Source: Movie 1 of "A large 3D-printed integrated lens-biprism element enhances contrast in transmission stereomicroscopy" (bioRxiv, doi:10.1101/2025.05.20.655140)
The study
The authors 3D-print a single optical element, a convex lens joined to a biprism, and place it in the light path below the specimen of a Greenough-type stereomicroscope. It is designed to send two collimated beams that cross at the specimen, one for each detection axis. They test how it affects images of transparent specimens.

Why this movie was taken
It compares two illumination setups on living, unstained tissue, the abaxial epidermis of a white onion (Allium cepa) mounted in phosphate-buffered saline. It is label-free transmitted light in greyscale, with no fluorescent marker, at 4.5× zoom, one frame every 6 s; the printed clock runs from 0 to 594 s. Top row: wider view, scale bar 500 µm. Bottom row: digitally magnified region, scale bar 200 µm. The columns are not labelled; from the order in the paper, left is probably three ground-glass diffusers only, and right the diffusers plus lens-biprism. The left panels are blank by the last frame.

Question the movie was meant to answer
What structure and what movement, if any, can be seen in live onion epidermis under each illumination, and do the two views differ?

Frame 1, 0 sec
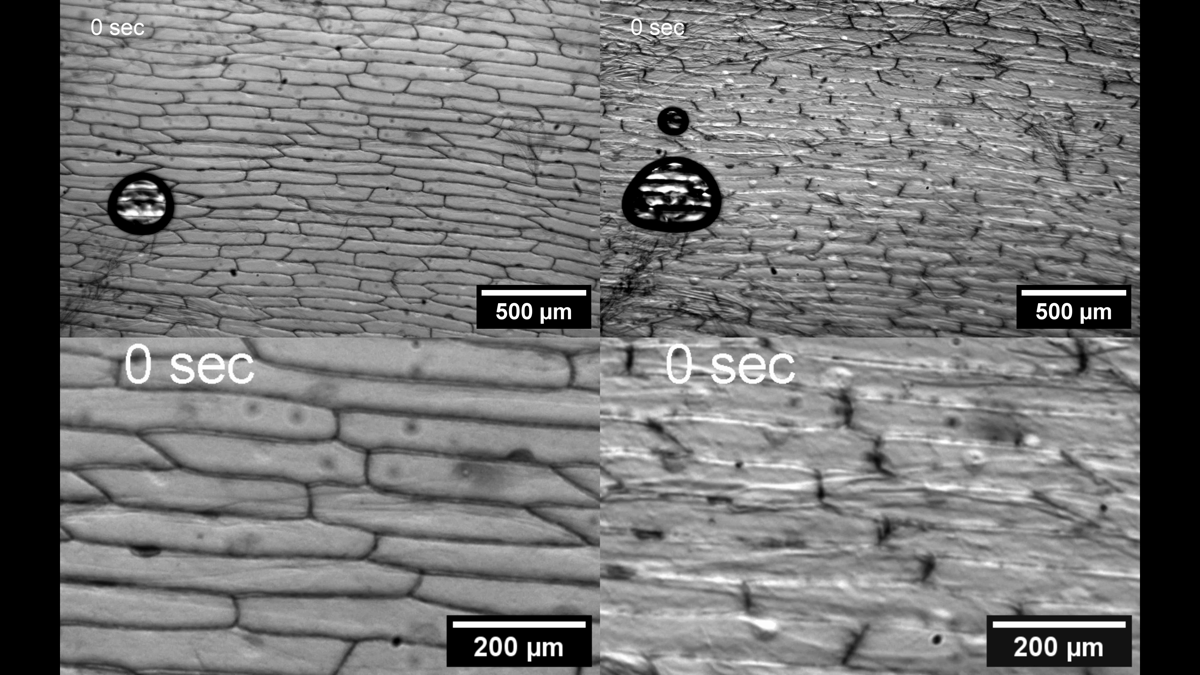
The system is a living sheet of onion bulb-scale epidermis, made of elongated cells joined along shared walls of cellulose and pectin. In such cells, a large vacuole presses a thin layer of cytoplasm against the wall, and turgor keeps the cell firm. In plant epidermis generally, myosins carry organelles along actin bundles in this layer and in strands crossing the vacuole, at about one to a few micrometres per second (PMC4591342). The experiment asks whether each illumination reveals this streaming without a stain, through refractive-index differences alone.

The tissue appears intact: its cells, roughly 300–400 µm long and 60 µm wide, interlock with tapered or blunt ends and show no obvious shrinkage of the protoplast from the wall. Under the presumed diffusers, walls form continuous dark outlines around nearly featureless interiors; a few round, haloed spots could be nuclei or out-of-focus particles. With the presumed lens-biprism, the same tissue shows bright long walls, dark end walls and fine lengthwise streaks. It also shows half-disc bodies about 35 µm across, seated against side walls; these are probably nuclei, and the diffusers barely show them. The dark-rimmed discs are trapped air bubbles, and their differing shapes suggest separate recordings. One frame cannot show whether the cytoplasm is moving.

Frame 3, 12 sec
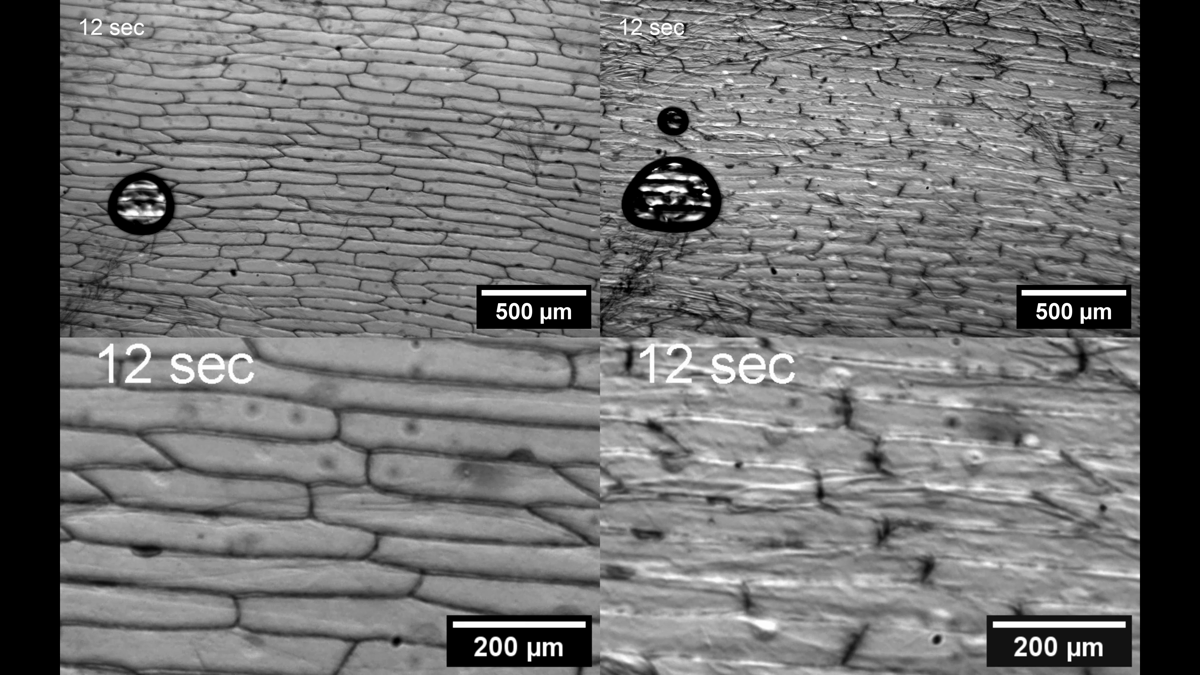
The cells already carry material along their side walls under the presumed lens-biprism. In one long cell, small dark and bright features along one side wall move one way by about 7 µm in these 12 s, while those along its opposite wall move the other way by about 5 µm. Along one wall of a cell near the centre, features shift about 4 µm away from its end wall. The walls, end-wall junctions and round, haloed spots keep their places, so the sheet is not drifting.

Opposite travel along the two sides of one cell is what a circulating layer of cytoplasm would give. At about 0.4–0.6 µm/s it is near the lower end of the mean organelle speeds, 0.6–1.5 µm/s, measured in tobacco-relative leaves (PMC4591342). Fluid moving in the wall space is another possibility, and the features are probably clumps or uneven patches of cytoplasm and not single organelles.

Under the presumed diffusers, no such movement is resolved and the walls are almost still, slipping by less than 1 µm.

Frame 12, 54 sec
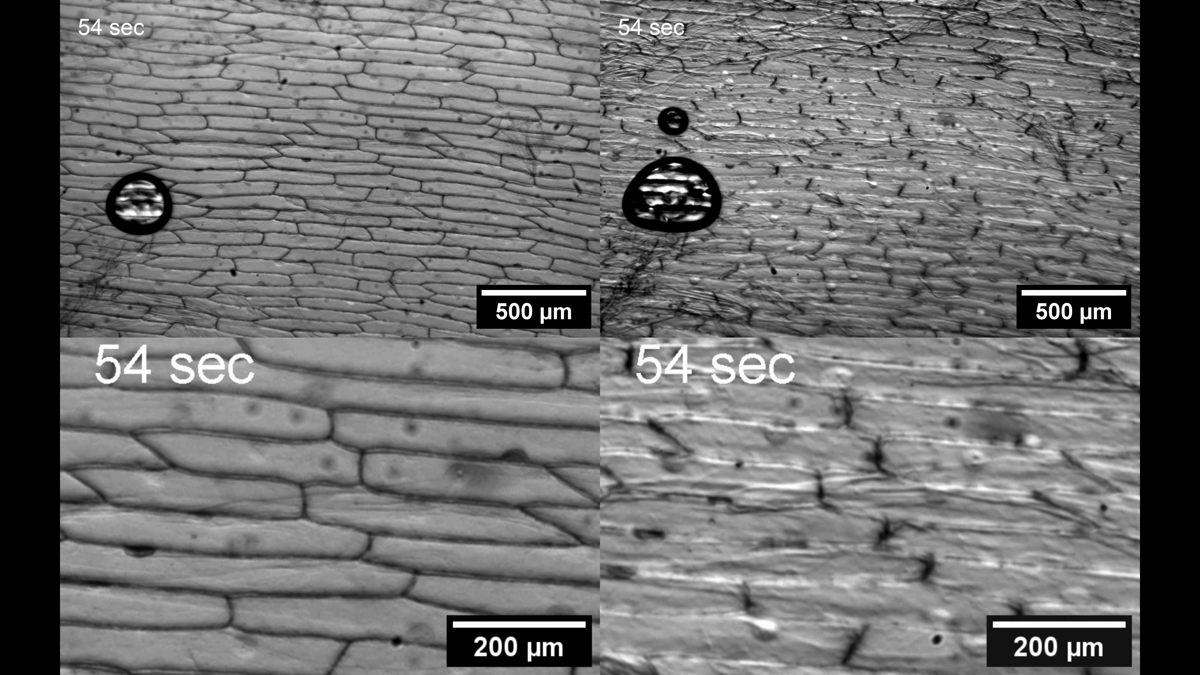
Material continues to travel along side walls under the presumed lens-biprism, with the tissue itself in place. In the long cell the features move about 25 µm along one side wall and about 12 µm in the opposite direction along the other, and in the cell ending near the centre they run about 11 µm away from its end along one wall. This two-way travel at roughly 0.3–0.6 µm/s fits cytoplasmic streaming.

On the presumed diffuser side the epidermis slides bodily along the cells' long axis, by about 8 µm. It goes in two jerks, between 18 and 24 s and between 30 and 36 s, and is then still. Side walls, end walls and the nearby bubble shift together, so this is a passive slip of the mount, and not growth, turgor loss or streaming.

Several round, haloed spots stay fixed while their cells slide beneath them, and some recur at matching positions in both views, so they are probably dirt in the shared optics and not nuclei. A dark half-disc on a side wall travels with the tissue and belongs to the specimen.

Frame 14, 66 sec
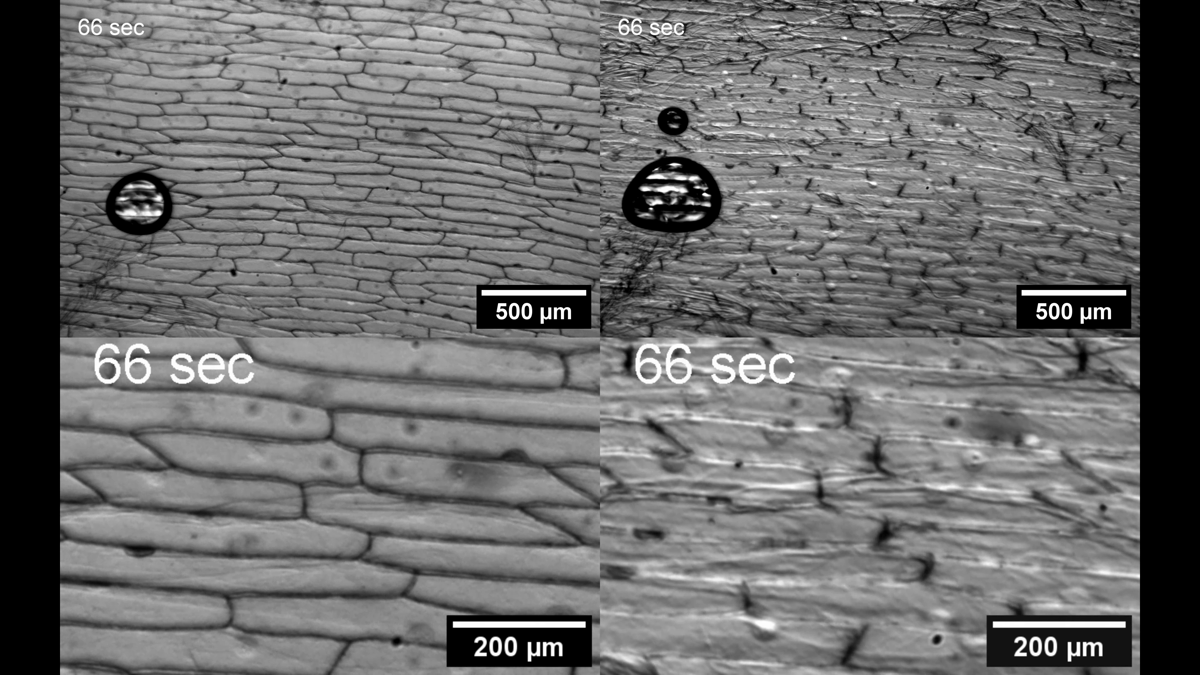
The cells keep material moving along their walls while their outlines stay fixed. Under the presumed lens-biprism, features in the long cell advance about 9 µm along one side wall in these 12 s and about 4 µm the other way along the opposite wall. In a second cell, beyond a branched end wall, they approach that end along one side wall and leave it along the other. Each lane keeps one direction, as expected for cytoplasm following a stable set of actin tracks, although actin itself is not visible.

Under both illuminations, side walls, end-wall junctions and the half-disc attached to a side wall keep their places, and no cell shows swelling, shrinkage or a protoplast pulling away from its wall. That fits steady turgor, although so short an interval is a weak test of it. The earlier slip on the presumed diffuser side has stopped, and no matching movement along the walls can be resolved there.

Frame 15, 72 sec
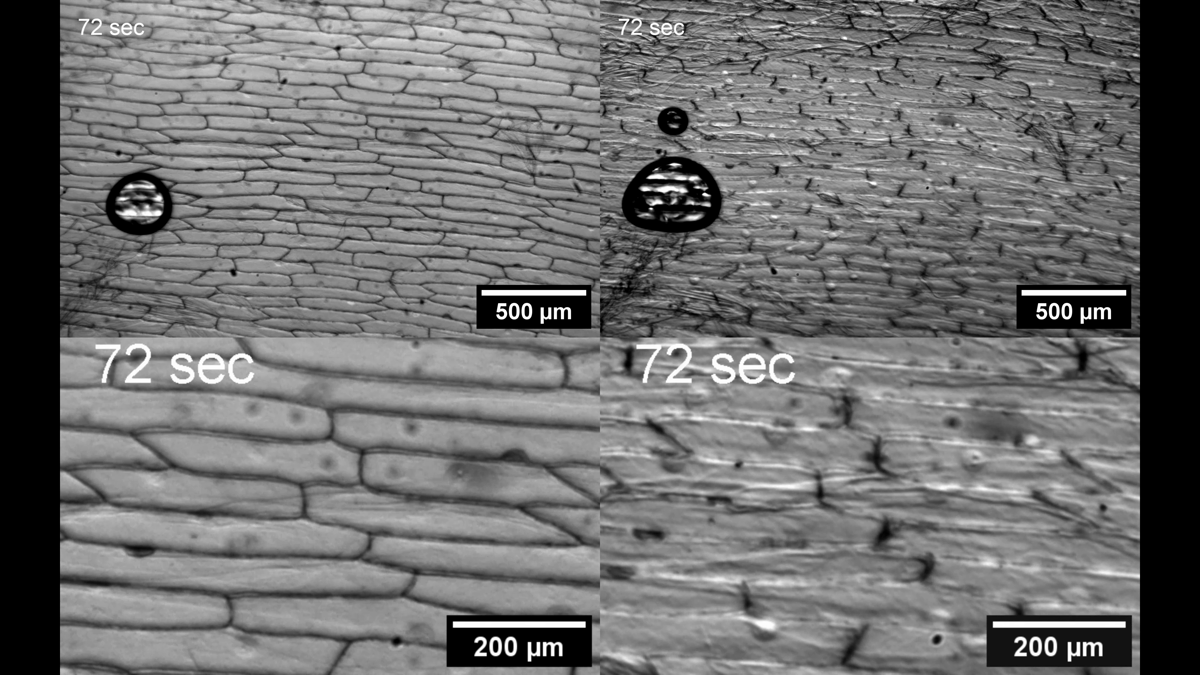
The streaming-like movement is just detectable even over this single 6 s step. Under the presumed lens-biprism, features along the side walls shift by about 1–2 µm in most lanes, and by several micrometres in the lane approaching the branched end wall, each in the direction it had before. The pattern of the tissue changes several times more than under the presumed diffusers, where the lanes stay within measurement error.

Side walls, end-wall junctions and the wall-attached half-disc keep their positions under both illuminations, and no cell changes outline. What moves therefore lies inside or along the walls and not in the tissue as a whole. An organelle streaming at several micrometres per second would jump tens of micrometres between frames and could easily be missed, so the slow features followed here may represent only the more sluggish part of the cytoplasm. Fine lengthwise lines inside some cells under the presumed diffusers hold their place and fit wall or cuticle texture.

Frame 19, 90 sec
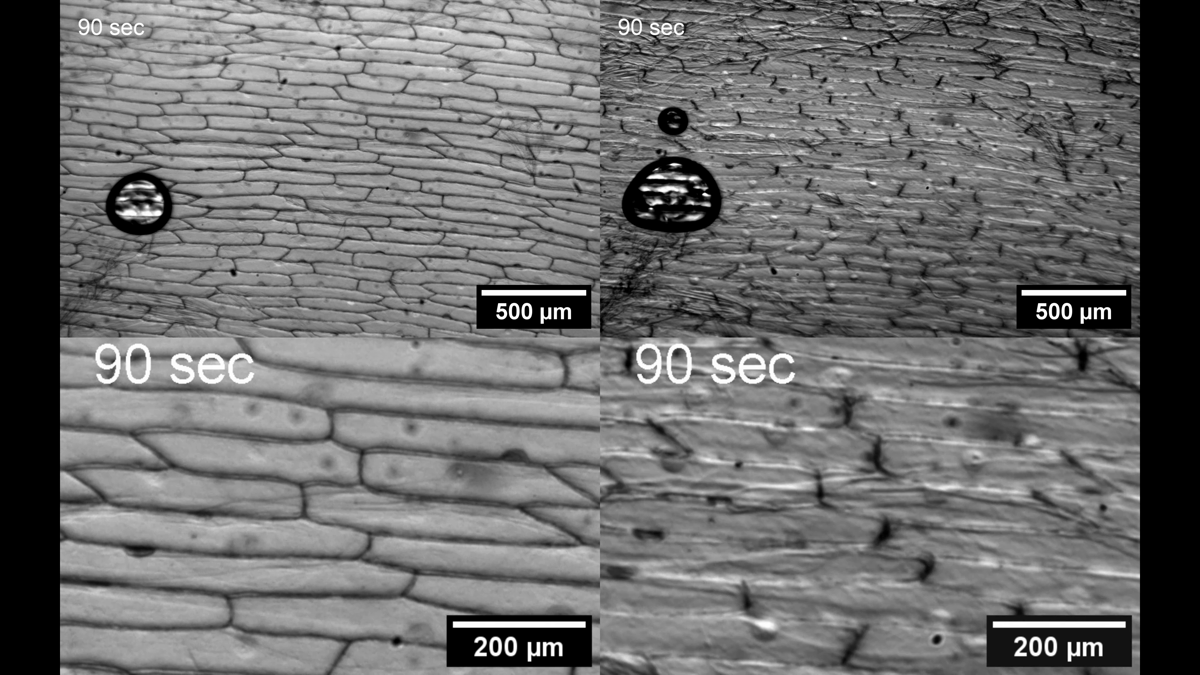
The cells continue two-way transport along their side walls under the presumed lens-biprism. Over these 18 s, features in the long cell travel about 11 µm along one wall and about 5 µm back along the other, and in the cell with the hooked end they move about 4 µm away from that end along one wall. Along the opposite wall of the hooked-end cell, movement is slower and runs toward the end. The two sides of this cell therefore behave like the outgoing and returning halves of a loop, though the turn at the end wall is not resolved.

All end walls and side walls stay in place, so neither tissue drift nor a focus change, which would affect both sides alike, explains opposite directions. Cytoplasm is the likeliest carrier; fluid in the wall space would not obviously run in opposite directions on the two sides of one cell.

Under the presumed diffusers, the walls hold their places and no lane shows comparable movement.

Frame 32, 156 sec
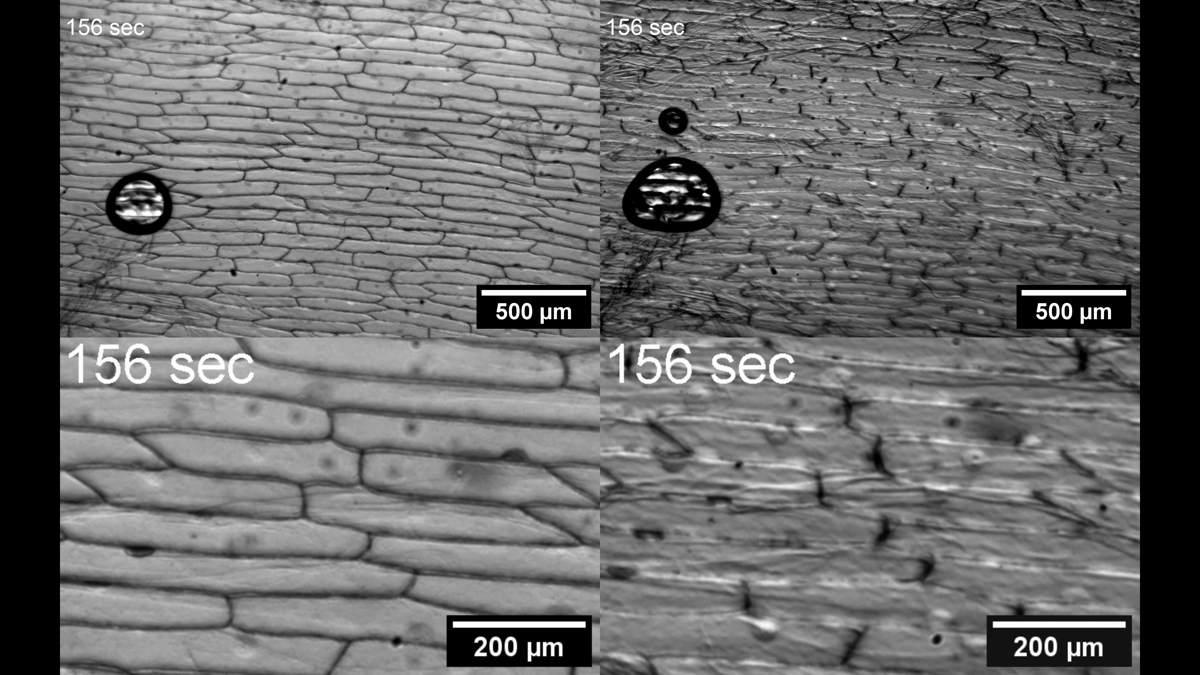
The cells keep streaming material along fixed walls, and the dark material at their ends changes shape with it. Under the presumed lens-biprism, a dark streak on one side wall of the hooked-end cell travels away from the end at about 0.3–0.4 µm/s through most of these 66 s, some 20 µm in all. At the hooked end itself, the dark lower arm draws out longer and thinner along the same wall, and an end wall a few cells away broadens into a pointed wedge by 156 s. The long cell continues to carry features in opposite directions along its two sides.

The arm lies at the start of the lane that leaves the hooked end, so it may be cytoplasm turning there and being drawn into the return stream. The contrast does not identify the material, and a small tilt of the end wall could also alter its outline, but not produce travel along the side wall.

Under the presumed diffusers, interiors show no comparable change and the walls stay put.

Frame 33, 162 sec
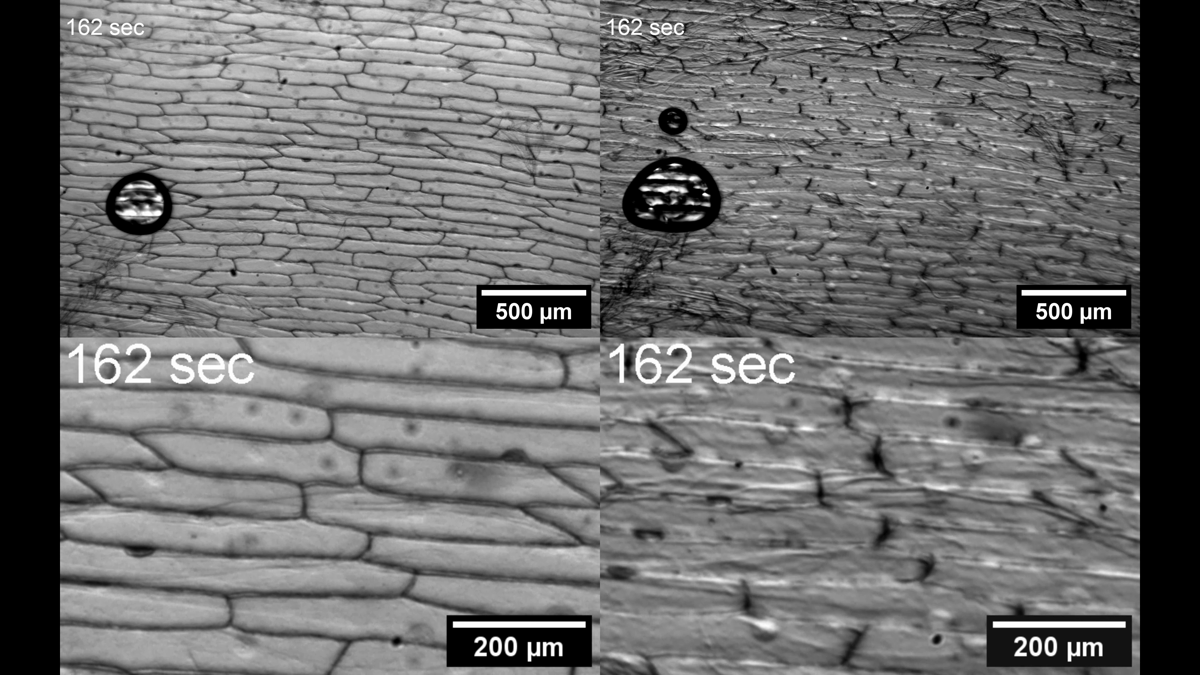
The epidermis keeps its outlines over this 6 s step while material along the side walls moves on by about 1–4 µm under the presumed lens-biprism. Opposite walls of the long cell, and opposite walls of the cell beyond the branched end wall, again carry it in opposite directions. The hooked end and the other dark cell ends keep the shapes they had reached by 156 s, so the ends remodel more slowly than the features along the walls advance.

A single step is close to the limit of what can be followed, but the directions agree with those of the preceding minute, as expected for continuous streaming. Fast small organelles could still go unseen.

Under the presumed diffusers, walls and faint lengthwise lines persist. One oblique line appears to run on past an end wall into the neighbouring cell. A cytoplasmic strand belongs to a single cell, so this line is more probably a fold or ridge in the cuticle or outer wall.

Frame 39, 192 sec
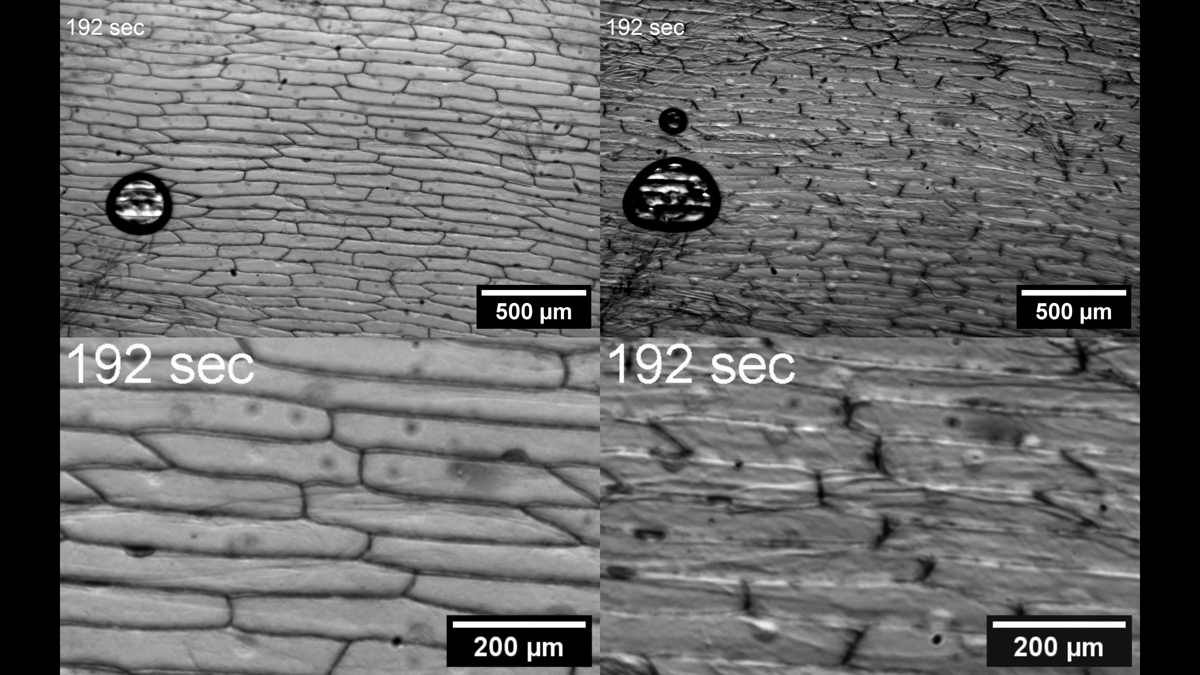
The cells go on carrying material along their walls, and dark material advances toward one end. Under the presumed lens-biprism, a dark clump on the upper-contrast side of the cell beyond the branched end wall moves toward that end at about 0.5 µm/s, while features on its opposite side move away at a similar speed. In the long cell, and in the hooked-end cell, the two sides also carry features in opposite directions at 0.2–0.3 µm/s.

The hooked end keeps its thin lower arm through these 30 s, as a fine line along the wall from which the return stream leaves. The persistence of this arm while other features travel past suggests a fairly stable path or pool of cytoplasm at the turn, perhaps anchored by actin, though it could also be wall relief. The side walls and wall-attached bodies stay in place, so the sheet is not sliding.

Under the presumed diffusers, the corresponding cell ends and interiors show no clear change.

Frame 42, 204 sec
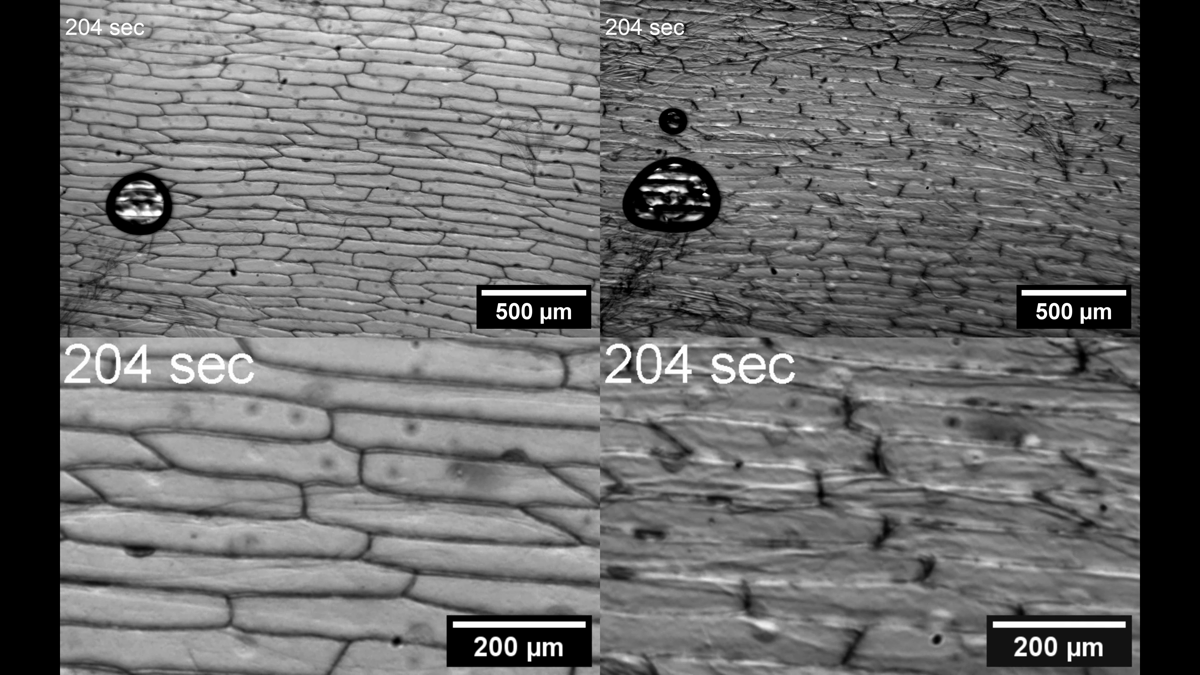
The epidermis keeps its walls and cell ends unchanged over these 12 s while material along the side walls keeps moving. Under the presumed lens-biprism, features advance about 2–7 µm, in the same direction as before in every lane: toward the hooked end along one wall of its cell and away along the other, and likewise toward and away from the branched end wall in the neighbouring cell beyond it. The hooked end still carries its thin lower arm.

The ends therefore pause while transport does not, so a still end is not a sign that the cytoplasm has stopped. Movement that persists in opposite directions on the two sides of several cells cannot come from a focus or height change that has settled. Cytoplasmic streaming remains the likeliest cause.

Under the presumed diffusers, walls and the faint lines inside cells are unchanged, and no movement along the walls can be distinguished clearly from noise in so short a time.

